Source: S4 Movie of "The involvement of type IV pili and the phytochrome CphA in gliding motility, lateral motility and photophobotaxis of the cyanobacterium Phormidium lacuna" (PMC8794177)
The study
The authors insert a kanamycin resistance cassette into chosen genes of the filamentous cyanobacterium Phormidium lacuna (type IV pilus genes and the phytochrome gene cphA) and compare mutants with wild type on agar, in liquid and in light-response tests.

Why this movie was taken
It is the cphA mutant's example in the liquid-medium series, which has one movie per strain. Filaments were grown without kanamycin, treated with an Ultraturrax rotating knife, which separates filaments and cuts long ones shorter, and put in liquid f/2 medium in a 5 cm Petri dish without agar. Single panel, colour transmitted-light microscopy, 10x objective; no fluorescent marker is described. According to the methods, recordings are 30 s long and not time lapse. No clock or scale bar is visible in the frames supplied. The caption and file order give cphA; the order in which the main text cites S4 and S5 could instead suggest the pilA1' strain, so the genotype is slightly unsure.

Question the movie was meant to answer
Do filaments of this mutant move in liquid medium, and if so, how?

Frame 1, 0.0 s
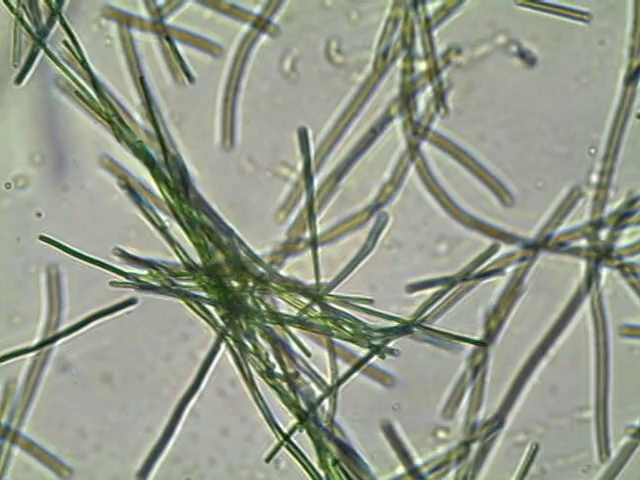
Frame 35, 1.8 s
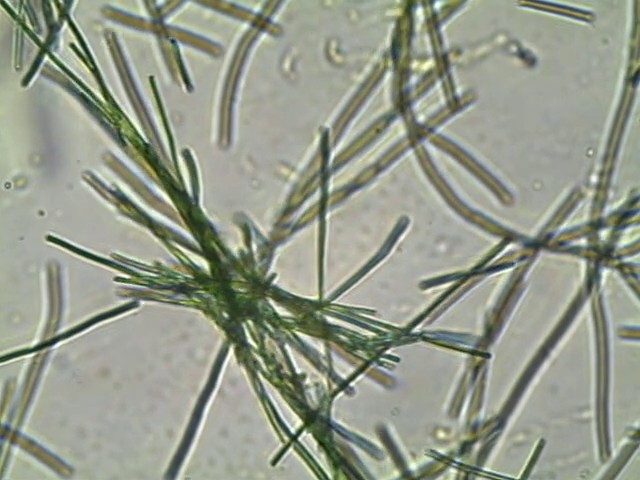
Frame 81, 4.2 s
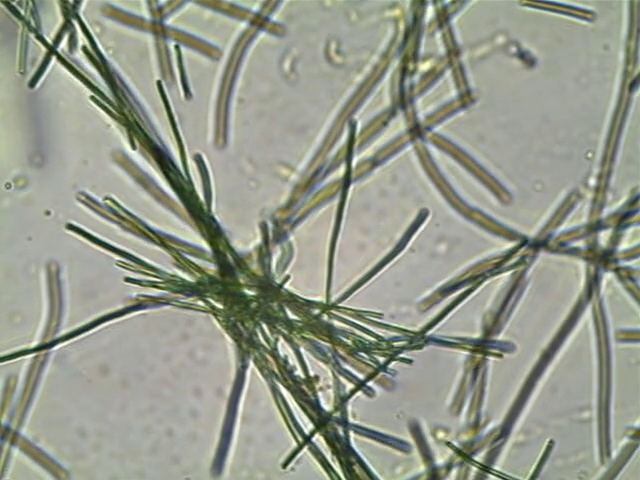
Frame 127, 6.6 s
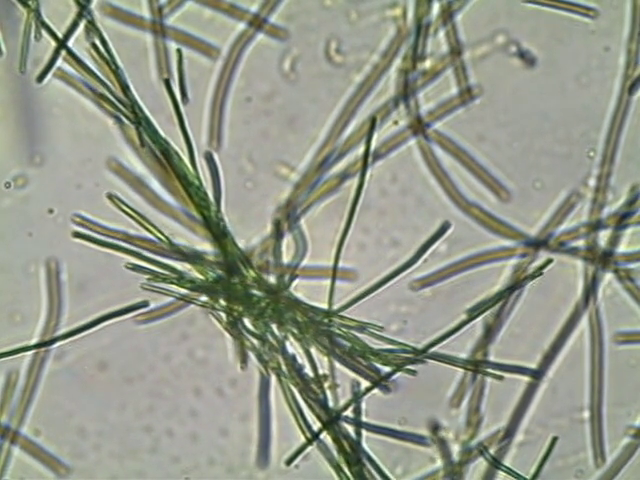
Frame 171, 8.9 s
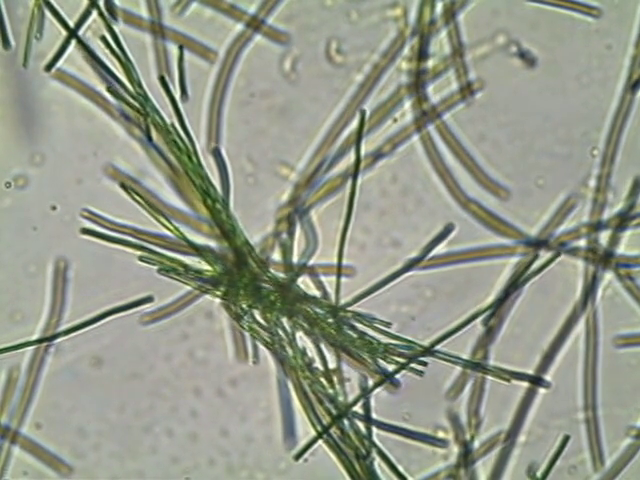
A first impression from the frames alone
One filament swings back and forth about a hinge: a slow oscillation, not a single pull. Seen: the filament starts tipped toward the trailing side, passes vertical near 1.8 s, leans toward the leading side by about 6.6 s, returns through vertical near 11 s, leans back until about 16-18 s, then crosses vertical again and leans toward the leading side by 27-30 s. Its base stays attached to the core throughout. Its shaft is slightly S-bent near 6 s and straighter later. The notes describe each swing separately, but together they give about one and a half slow reversals. The shared drift does not reverse at those times, except late. Inference: alternating pulls from opposed contacts (a tug-of-war), gliding reversals of the filament or a neighbour, or rolling of its curved base could each produce this. Passive turning of a base trapped between sliding neighbours is the main alternative.

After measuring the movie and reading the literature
Swinging bacterial filament may be a rotating crooked rod
A cyanobacterial filament stuck in a clump swings left and right in liquid, and its kink flips to the other side as it swings, which suggests, but does not prove, that it turns about its own long axis like a bent rod rather than being pulled back and forth.

First, what is missing: nothing here shows a filament surface rolling, no clean height signal was obtained, and there is no longer recording or killed-bundle control. The cause is therefore inferred.

A filament rooted in a drifting clump of Phormidium lacuna leans right, left and right again in 30 s. Tracing confirms the first reader: +16 degrees at 6 s, -14.5 at 16 s with a plateau to about 21 s, +16 at the end, upright near 1, 11 and 25.5 s. A 25 s sine fits, but with 1.2 cycles 'oscillation' means two reversals of one filament. The swing is not clump rotation, which spans 11 degrees with the opposite sign. Swing rate does correlate with clump speed (-0.70), so drag may contribute.

The still-frame reader missed that the S-kink reverses: one way at 6 s, gone at 11 s, the other way at 14-22 s. It correlates with angle at -0.97 and with angular velocity at -0.13, in 12 of 12 jittered retraces, and shows in straightened strips. This suggests a crooked rod turning about its own axis, the free arm sweeping part of a cone.

The count is 2 of 3 filaments. A pilA1' filament flipped its bow from -11 to +11 px during a sweep. The target's neighbour swept 40 to 86 degrees without a clear flip. Other results also speak against a simple rigid crook: the target's kink at 30 s is less than half of that at the same angle at 6 s; in the pilA1' filament the bow differs on the outward and return sweeps and correlates 0.50 with angular velocity; and focus gives no clean quarter-cycle lag. Alternating pulls remain a live rival at about 30%.

Swinging itself is visible in 3 of 3 other motile movies, and pilT shows little change, with a different camera.

The paper reports back-and-forth lateral motion needing type IV pili, could not quantify it, and proposes force through an extracellular network. Its Fig 3 overlays two times 10 s apart. Axial rotation with tip precession is published for a gliding Phormidium, and rotation coupled to gliding for Lyngbya and Fluctiforma. What is left as new is a kink-reversal signature in anchored filaments in liquid. I put axial turning at 50% for this filament and make no claim for lateral motility in general.

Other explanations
1. Alternating pulls from opposed contacts or matrix (first reader's tug-of-war; closest to the paper's network idea): about 30%. Gives pauses, reversals and uneven kinks; an elastic load also keeps bend in phase with angle. Against: it needs opposing couples on a shaft that looks free in liquid, mirrored at each reversal. Not excluded.
2. Passive turning of a base trapped between sliding neighbours, or core rocking/rolling: about 15%. In-plane core rotation has the wrong sign, and in-plane turning cannot mirror a kink; a half-turn of the whole core is not seen. The -0.70 correlation with core velocity speaks for some contribution.
3. Flow or drag alone: under 5%. The tip leads the base in the first and third swings and bend does not follow angular velocity in the target; no flow tracers were tracked, so flow itself is unmeasured.
4. Gliding reversals: possible driver under 1 or the best explanation; base is buried, not testable.
5. Tracking or encoding artefact: under 2%.

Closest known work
Nearest: PMC4284469 (Phormidium sp. KS; opened, passages): filament rotates clockwise about its long axis in forward movement on agar and its tip shows 'a precession movement'; cites Naegeli 1860 for back-and-forth motion with rotation about the axis. What is left as new: a kink-reversal signature in an anchored filament in liquid, in 2 of 3 filaments, without direct proof of rotation.
PMC8794177 (source; opened): same movie, back-and-forth lateral motion; no rotation or shape analysis.
PMC12956854 (Lyngbya; opened, passages): clockwise rotation coupled to gliding, type IV pili model, head and tail oscillation in hydrated medium; surface gliding.
PMC12286601 (Fluctiforma; opened, passages): rotation coupled to translation, reversals of a few seconds, buckling; surface gliding.
PMC13383048 (same group, later; opened, passages): no passage on lateral motion or rotation was returned.
PMC4561352 (Lake Huron; abstract only): re-aggregation in liquid.

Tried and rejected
Focus and colour as signed height: contaminated by filaments crossing behind and by focus changes shared with the lower shaft and the neighbour; no clean quadrature. Projected length (137 to 174 to 138 px) as tilt: fixed 26 s sine R2 0.69, correlation with angular velocity -0.73, but the free sine fit failed (R2 0.01) and my hand points set the ends. Neighbour as a second flipping case: no clear flip, and its trace fails at the tip after about 23 s. Strict in-phase rigid crook in S5: not met on the return sweep; the focal plane appears to change near frames 551-601. Swings in S2 and S3 judged by eye only. Base sliding along the core not measured. No physical lengths: no scale bar in the movie.

